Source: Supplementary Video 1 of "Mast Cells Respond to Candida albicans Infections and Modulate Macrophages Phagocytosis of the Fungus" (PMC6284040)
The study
The authors co-culture mouse bone marrow-derived mast cells (BMMCs) with live Candida albicans, a commensal fungus that can grow as yeast or as hyphae. They test how mast cells respond to the fungus and whether they influence macrophages.

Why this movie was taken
It is part of the basic description of contact between mast cells and fungus. BMMCs were labelled with the red dye FAST DiI before the experiment; the fungus (wild-type strain SC5314) is described without a label and is seen in transmitted light (grey). Methods: BMMCs and yeasts plated 1:1 in a chamber slide, 37°C, 5% CO2, 40× objective, red fluorescence over phase contrast/bright field. BMMC genotype is not stated for this movie (probably wild type). Single panel. The printed clock runs from 00:00:00 to 03:45:00 (h:min:s); Methods give one image per 10 min for 12 h, which does not fit the clock and number of distinct frames, so the interval is unsure. The time between mixing and clock zero is not stated. Scale bar 25 µm.

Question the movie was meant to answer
Do mast cells interact with live C. albicans during co-culture and, if so, with which form of the fungus, when and how?

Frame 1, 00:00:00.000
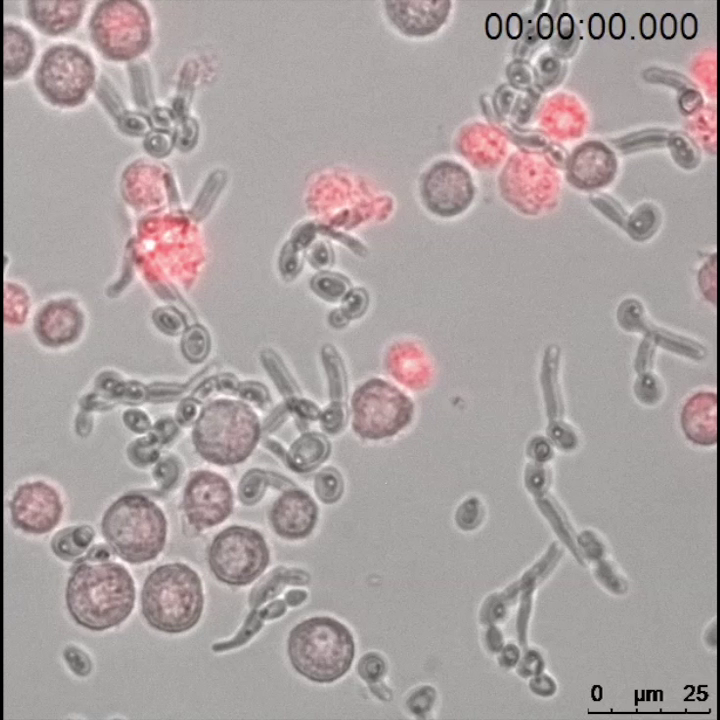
Mast cells, tissue-resident sentinels packed with secretory granules, are sharing a dish with live Candida albicans that is already switching from yeast to filamentous growth. In other work, mast cells sense fungal wall β-glucans and mannans through receptors such as Dectin-1 and TLR2, then release granule contents and cytokines; how far they engulf fungi is less settled. Warmth and CO2, with serum if present, drive Candida's switch through Ras1–cAMP–PKA signalling, and polarised tip growth makes a filament that is harder to engulf. The experiment asks whether mast cells engage the fungus, and in which form.

Many ovoid yeasts here already carry germ tubes roughly 10–15 µm long, while a few remain unfilamented or budding, so the fungus probably had an hour or more of warmth before clock zero. Most mast cells are still round, granular and about 10–14 µm across, as expected for suspension-grown cells. DiI, a membrane dye, varies widely among them, reporting labelling and perhaps cell condition rather than activation. Several already touch fungi: one bright cell overlaps germ tubes whose mother yeasts remain outside, and another is irregular with a lobe beside a fungal cluster. These contacts may be active or merely the result of settling together; overlap alone cannot establish uptake.

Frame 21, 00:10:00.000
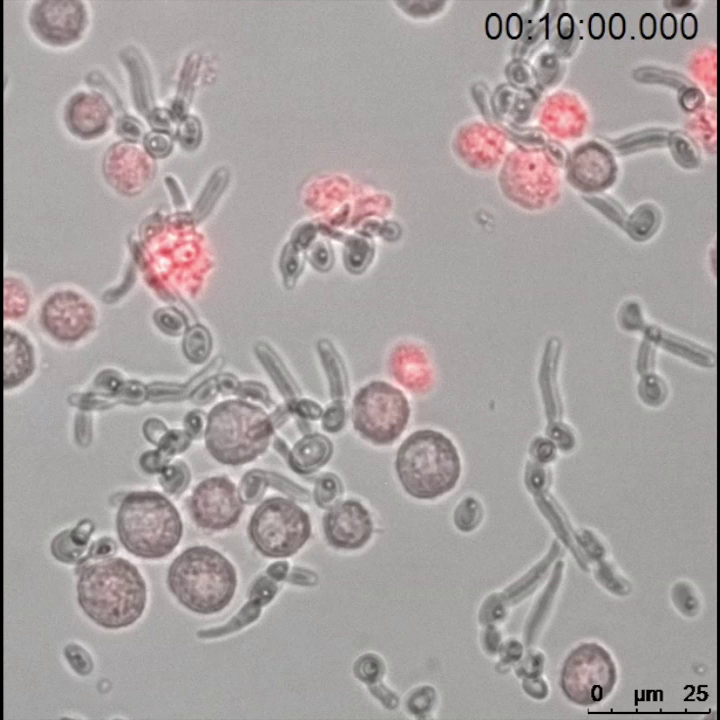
The fungus keeps extending by tip growth while mast cells sort into loose and held populations. Germ tubes with steady mother yeasts lengthen by roughly 1–2 µm in ten minutes, including those away from mast cells, so early contact has not visibly stopped filamentation.

Round mast cells without firm contacts shift by several micrometres or more while keeping their shape, which fits drift of barely adherent cells better than crawling toward the fungus. The strongly DiI-labelled cells around the filament cluster barely move, and the bright cell overlapping germ tubes stays with them as its paler neighbour separates. Adhesion to the fungal wall probably anchors these cells, though resting on the glass could too.

Loose yeasts have closed up beneath the irregular mast cell, which now looks more clearly two-lobed; it may be pulling them in, but drift is equally possible. A large round mast cell now overlaps a germ-tube tip after shifting toward it, which shows contact, not uptake.

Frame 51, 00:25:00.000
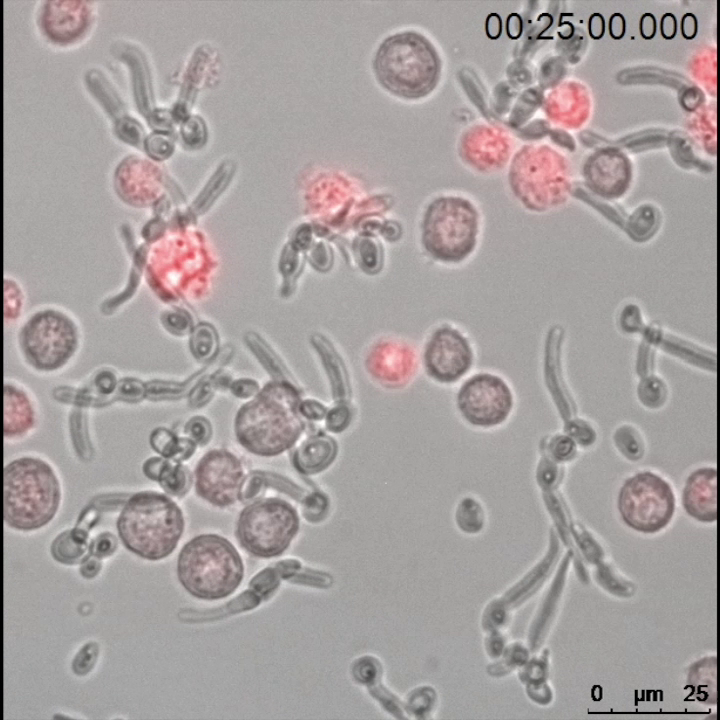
Firm attachment to filaments now separates held mast cells from loose ones. Unattached round cells travel tens of micrometres, mostly in one direction and without changing shape, which strengthens the case for passive drift in the medium. One that had rested beside a yeast cluster also leaves, so touching alone does not secure a cell.

The large mast cell that met a germ-tube tip does the reverse: it advances about 7 µm onto the filament toward the mother yeasts, roughens at the contact edge, then bulges over the adjoining filament base. Adhesion followed by actin-driven spreading would explain this, though drift may have helped, and the covered tube could lie beneath the cell rather than inside it.

The two-lobed cell's second lobe has thinned into DiI-labelled strips along fungal elements, suggesting membrane wrapping. Candida tips still extend by roughly 2–4 µm, so attachment has not visibly checked filamentation across the field.

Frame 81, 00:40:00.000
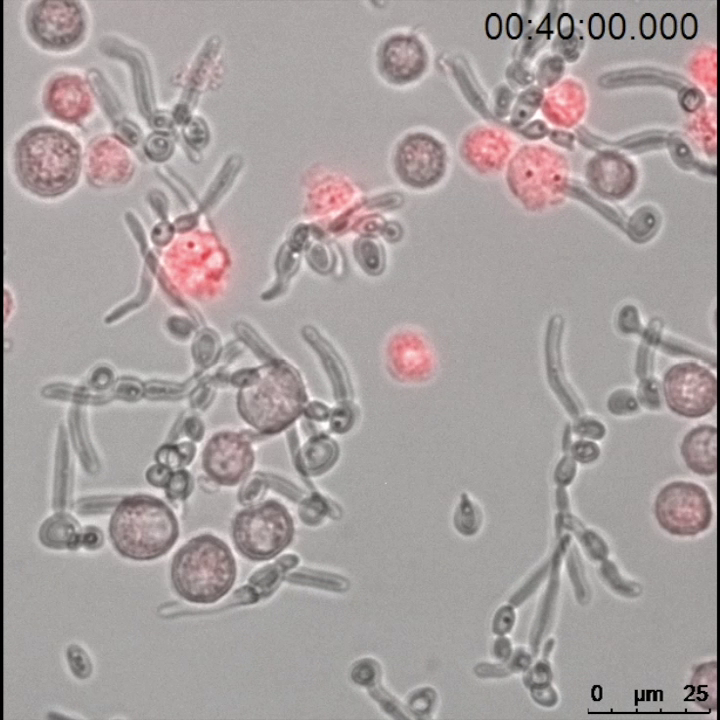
The large mast cell consolidates its hold on the filament. The bulge over the filament base is taken into a rounder body, which moves about 5 µm further along the fungus and now overlaps a neighbouring yeast. Stepwise spreading fits better than drift, since nearby loose cells come and go independently, but overlap still does not prove uptake. The pale neighbour of the bright cell stays put until about 35 minutes and then moves several micrometres away, so contact remains reversible, while the bright cell shifts together with its fungi.

Candida keeps growing: several filament tips, including one emerging past the DiI-labelled membrane of the two-lobed cell, advance roughly 3–4 µm, about 0.2–0.3 µm/min. Wrapping is therefore not visibly arresting that hypha, perhaps because the mast cell encloses only part of it. A lone yeast also sprouts a small projection, either a new germ tube or a bud. One germ tube appears to lengthen much faster at the cluster's edge, but it is probably tilting into the focal plane.

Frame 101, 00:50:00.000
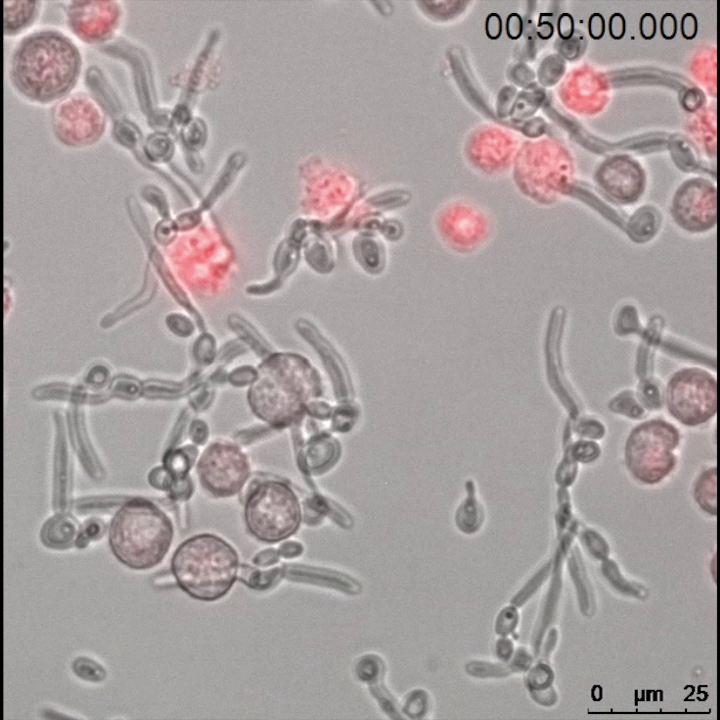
Mast cells keep sampling the fungus, and some hold on while others let go. One strongly DiI-labelled cell leaves its yeast cluster and moves about 4–5 µm to overlap a neighbouring filament tip, whereas a free DiI-labelled cell passes the two-lobed cell's fungi and travels roughly 30 µm in all, probably drifting. The large mast cell stays rounded on its filament and shifts another 2–3 µm over the adjoining yeasts.

Below it, one mast cell comes to overlap a germ tube. Another barely moves while a filament swings about 5 µm beneath or into its outline, with its tip still projecting beyond. Adhesion may be pulling this filament, but the fungal group also rotates, so passive movement is possible; uptake remains unproven.

Candida continues polarised growth. Exposed tips, including one beside the two-lobed cell, advance about 2–3 µm, and the lone yeast's projection lengthens into a narrow process, now favouring a germ tube over a bud.

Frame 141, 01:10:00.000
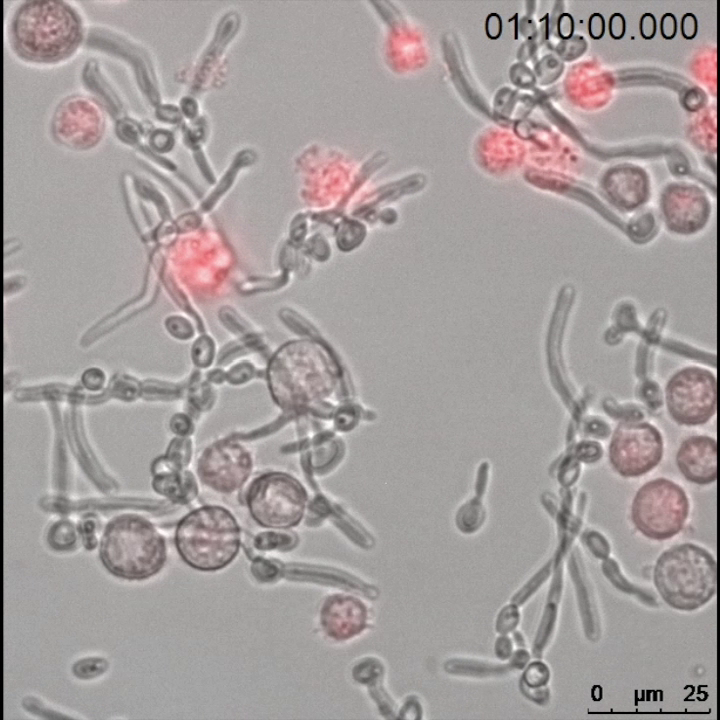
Mast cells are holding hyphae without stopping them. A large DiI-labelled cell in the filament cluster, whose margin met a growing hyphal tip by about 00:45, loses its round outline as that tip advances some 8 µm across its border; the tip now shows as a rod with DiI along it. This fits a hypha growing into a sleeve of adherent membrane, with the cell's spread either active or imposed by the fungus, though the hypha may simply lie under the cell. Its smaller DiI-labelled neighbour, which had moved onto another filament tip, stays round there.

At the two-lobed cell, a second filament tip emerges past the labelled membrane, while one yeast of the cluster shifts about 5 µm toward the cell. The cell may be pulling, but the cluster also rotates.

Contact with tips remains reversible: one DiI-labelled cell leaves a filament tip and a large, weakly labelled cell takes its place. The free DiI-labelled cell passes close to the attached pair, travels about 40 µm, then meets the tip of another filament at 01:10, suggesting possible capture after drift.

Candida still extends at roughly 0.2–0.3 µm/min, and the lone yeast's process is now clearly a germ tube.

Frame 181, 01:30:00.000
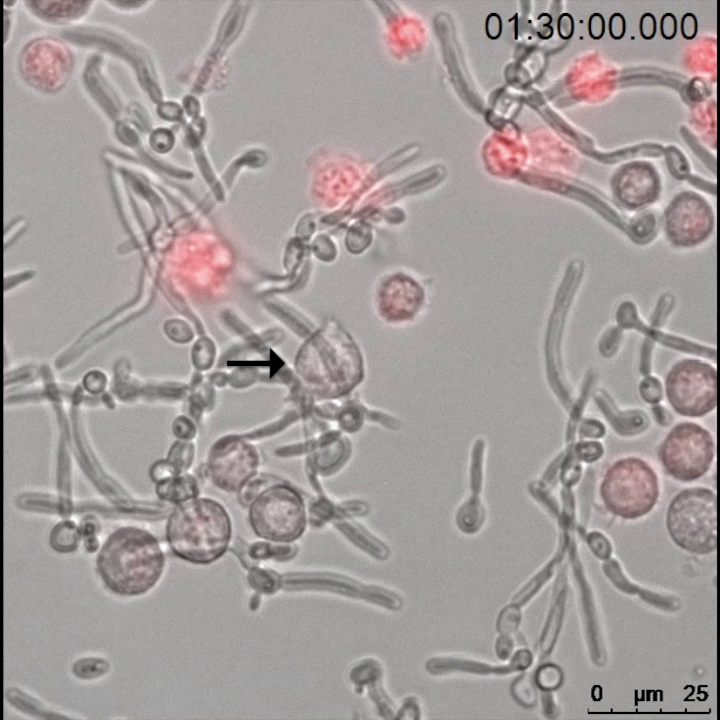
The large mast cell that has sat on its filament since the first half hour moves from resting against a hypha to working its membrane around it. Between 01:10 and 01:15 its margin flattens as the body shifts onto the filament; by 01:20 the hypha crosses the rounded cell, with its tip projecting beyond. The cell then draws out a pointed extension by 01:30. Because shape and position change together at the fungal contact, actin-driven wrapping fits better than drift. The authors' arrow marks this cell, but a hypha passing under or over it would look similar, so internalisation remains unproven; at most it would be partial.

The free DiI-labelled cell has been captured: after meeting the filament tip it moves about 2 µm further over it by 01:15 and then holds still to 01:30, so drift brought it but adhesion keeps it. A small, weakly labelled cell does the opposite, leaving another hyphal tip after 01:15 and travelling roughly 65 µm at 4–5 µm/min without spreading, probably carried by fluid.

Candida is still not checked: tips beyond the two-lobed cell and the lone yeast's germ tube advance roughly 4–6 µm in twenty minutes, and one hypha's mother yeast puts out a second projection.

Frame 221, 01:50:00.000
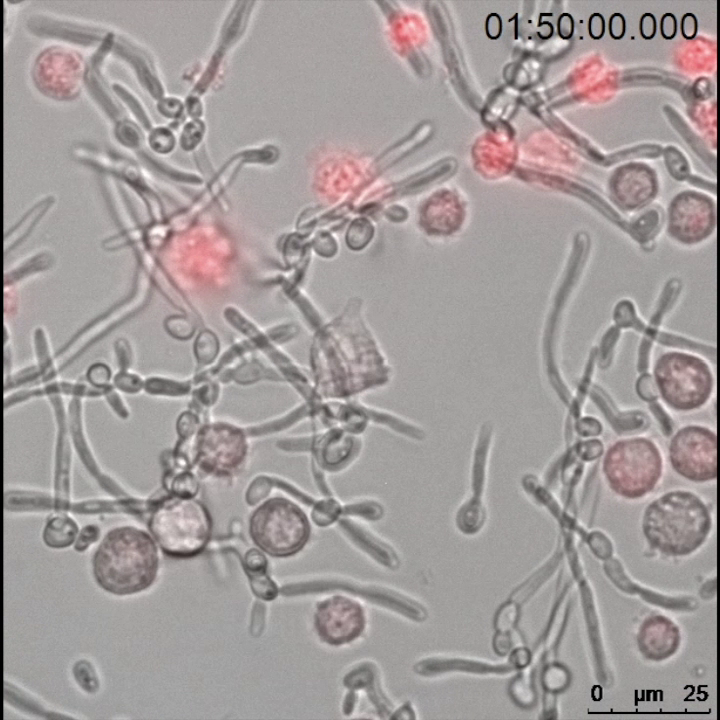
The marked mast cell goes from wrapping to spreading. Its pointed extension persists as a second corner forms by 01:40, then the whole body broadens by 01:50 from about 14 × 17 to 16 × 21 µm, growing paler and angular with a thin, jagged margin. Sustained change while it stays on the same hyphae suggests adhesion to the fungal wall with actin-driven flattening, perhaps over filaments too long to engulf. The lines across it could be hyphae, membrane folds or cytoskeletal bundles, so uptake remains unproven.

Nearby, the small mast cell roughens at its edge and shifts 2–4 µm toward the yeast chain, whereas its neighbour leaves a curved germ tube exposed and apparently intact, so that overlap was not internalisation. A second large mast cell, the one a filament swung beneath by 00:50, turns abruptly clear between 01:45 and 01:50 and its DiI signal falls; degranulation or membrane injury could explain this, and a focus change is less likely because neighbours stay granular.

Candida grows past an attached cell: the hypha held by the captured DiI-labelled cell emerges on its far side by 01:35 and keeps lengthening. Other tips gain about 2–5 µm, so attachment has not visibly checked growth.

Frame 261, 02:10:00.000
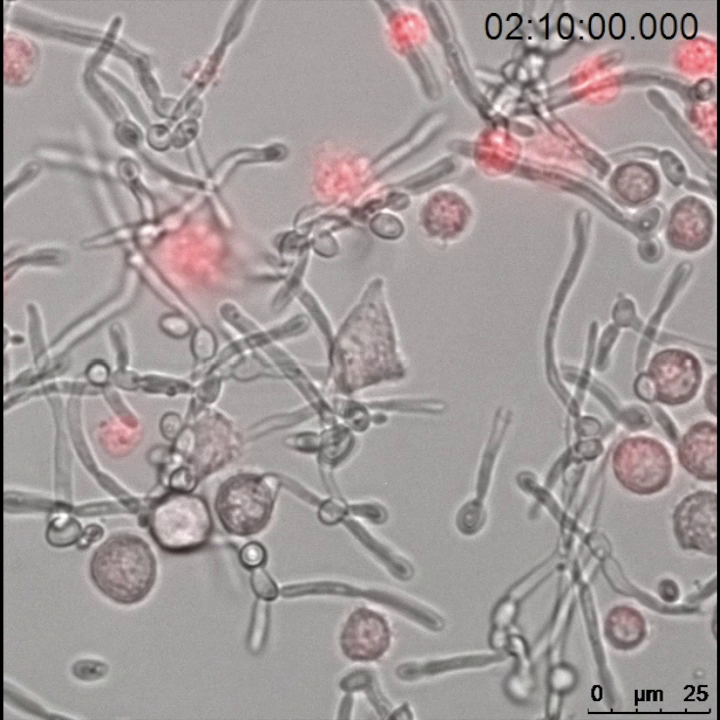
The mast cells are flattening and stretching along the fungus. The marked cell becomes a kite about 24 µm long, drawing one corner to a point. The lines across it fade, while hyphae that met its body now run along its edge, so those lines were probably folds, cytoskeletal cables or hyphae against its surface. This weakens the case for uptake.

The small mast cell by the yeast chain now does the same: at 01:55 it stretches along a hypha, by 02:00 it partly rounds up, then it spreads into a pale, angular sheet against the yeasts. Reach, retraction and spreading suggest active actin remodelling. Its neighbour re-engages the curved germ tube it had left, moving about 8 µm over its rounded base by 02:10, though adhesion or drift could explain this.

A small DiI-labelled cell arrives between 02:05 and 02:10 on the tip of a side branch that had gained about 5 µm since 01:40, a new contact with a growing end. The cleared large cell remains clear and becomes angular, favouring lasting granule loss or injury over a brief focus change.

Elsewhere Candida still grows: the lone germ tube gains about 4 µm, and a filament tip newly projects past the two-lobed cell's bright lobe.

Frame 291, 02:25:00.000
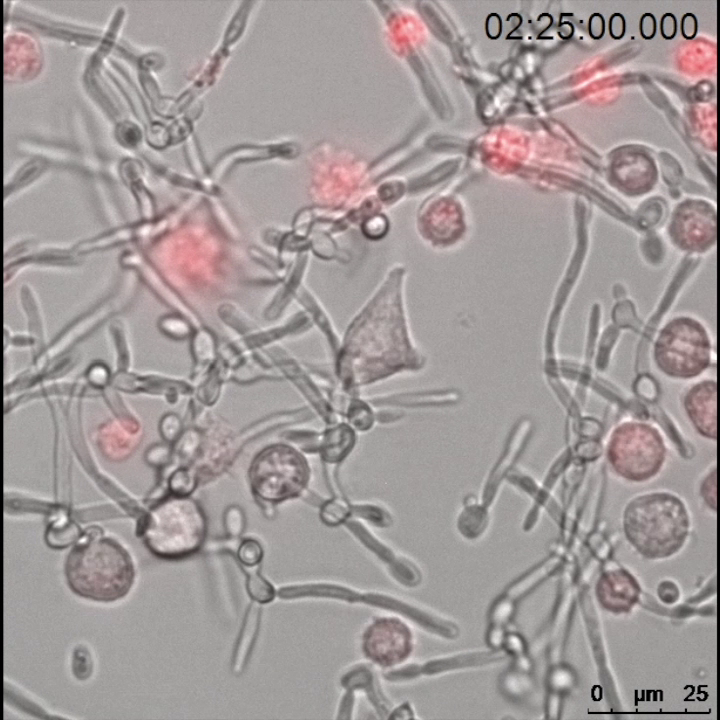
The mast cells' grip on the fungus stays dynamic, with one cell advancing along a germ tube while the marked cell stretches further. The neighbour attached to the curved germ tube by a pointed lobe holds until about 02:15, then moves roughly 9 µm along it by 02:25. It rounds up and covers much of the tube, while an ovoid fungal cell emerges where its body had been. Directed movement from an anchored lobe fits adhesion and actomyosin pulling. The clear rounded bodies now inside could be vacuoles or part of the fungus, making it a candidate for partial uptake, though overlap could explain them.

The marked cell draws its free apex out about 4 µm, reaching roughly 27 µm long while its base stays on hyphae, so it is extending rather than being carried. The cleared cell stays clear but loses some angularity, while the small cell by the yeast chain becomes fainter and thinner.

Candida continues growing: several tips gain about 3–5 µm, including one beyond labelled mast-cell membrane.

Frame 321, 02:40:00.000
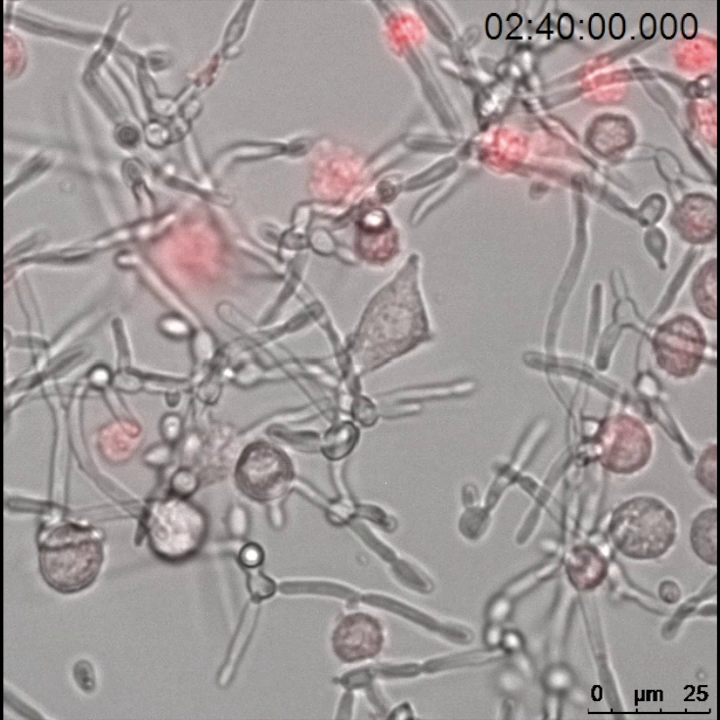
Round mast cells keep exchanging places on the fungus, and one exchange shows why overlap is not uptake. A cell crossed by pale bars leaves by 02:30, exposing an intact hypha; by 02:40 a second cell has moved onto it and shows the same bars, so they are most likely that hypha lying over or under the cells.

A DiI-labelled cell similarly leaves a filament, whose tip then emerges, and within about ten minutes moves some 14 µm to a refractile yeast, where it stays. Drift followed by adhesion could explain this. The candidate for partial uptake weakens: its clear bodies are no longer distinct, and the fungal tube projects further from beneath it.

The marked cell's apex advances about 4 µm while its base narrows and pulls back along the hyphae, suggesting crawling by front extension and rear contraction rather than simple stretching.

Candida remains unchecked: exposed tips gain about 3–4 µm, and an ovoid yeast develops a tapered new process.

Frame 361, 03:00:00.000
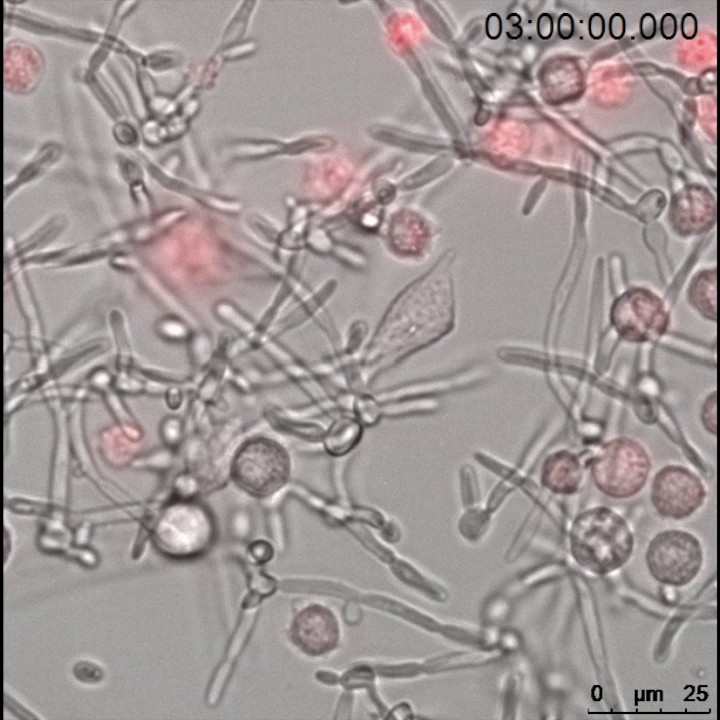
The marked mast cell is now crawling. Its free apex advances about 7–8 µm, and by 03:00 its side corner has smoothed away, turning the kite into a tapered body with a narrow tail still on the hyphae. Front protrusion with an adhesive, slowly released rear would explain this.

Elsewhere the round mast cells release fungi unharmed. The DiI-labelled cell that met the refractile yeast separates between 02:45 and 02:50, leaving it outside, so that adhesion was temporary. A cell that seemed capped by yeast drifts off and uncovers a cluster with germ tubes. The barred cell moves off its hypha after 02:50 and loses the parallel bars, confirming they were overlap.

A small DiI-labelled cell leaves a filament hub and travels about 20 µm to another mast cell, while a large granular cell shifts onto that hub and develops coarse clear patches. These could be vacuoles, granule loss or yeasts refracting light beneath it.

Candida's exposed tips still gain about 4–5 µm. The side branch capped by a DiI-labelled mast cell at 02:10 is an exception: it has lengthened only about 2–3 µm in the fifty minutes since, after gaining about 5 µm in the twenty-five before contact. The mast cell may be holding it back, or the branch may be growing up out of the focal plane.

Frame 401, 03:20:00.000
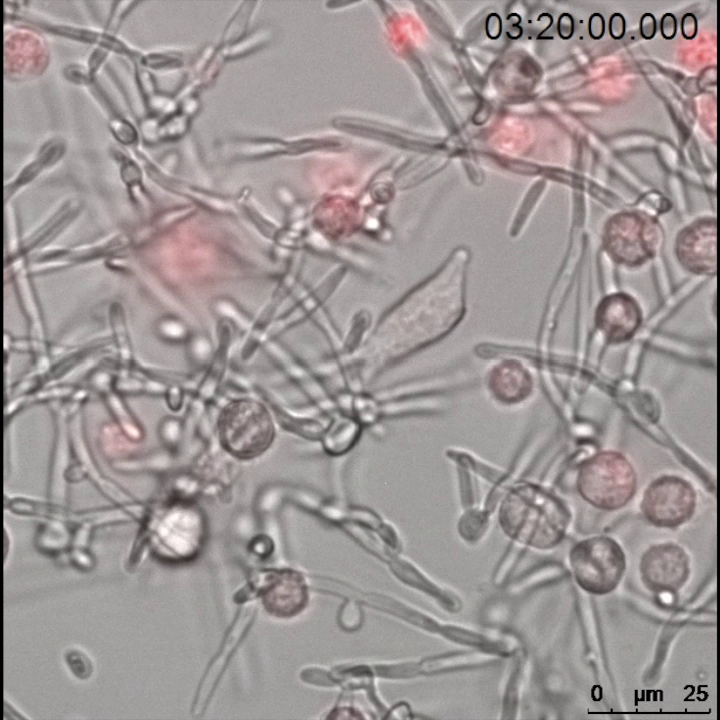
Mast cells keep trading places on the fungus, and one exchange settles the earlier candidate for uptake. The mast cell that had covered much of the curved germ tube leaves it by 03:05, exposing the tube intact, and comes to rest across hyphae about 10 µm away; the two had only overlapped.

The large granular cell leaves the filament hub for neighbouring hyphae about 15 µm away, where its patches give way to crossing lines. A previously uniform neighbour takes its place and develops similar patches by 03:20. Light refracted by underlying fungi now fits better than vacuoles or granule loss.

One small mast cell leaves its fungal contact, trails fine threads at 03:10, then rounds up beside another filament about 20 µm away. The threads may be membrane tethers or retraction fibres from released adhesions. The cell that had left the refractile yeast briefly overlaps it again, then moves past, leaving it outside.

The marked cell slows: its apex shifts only about 2 µm and becomes blunter while its tail stays on the hyphae, probably restraining it.

Candida tips mostly gain 3–5 µm, and one hypha's lateral bulb enlarges, probably a bud.

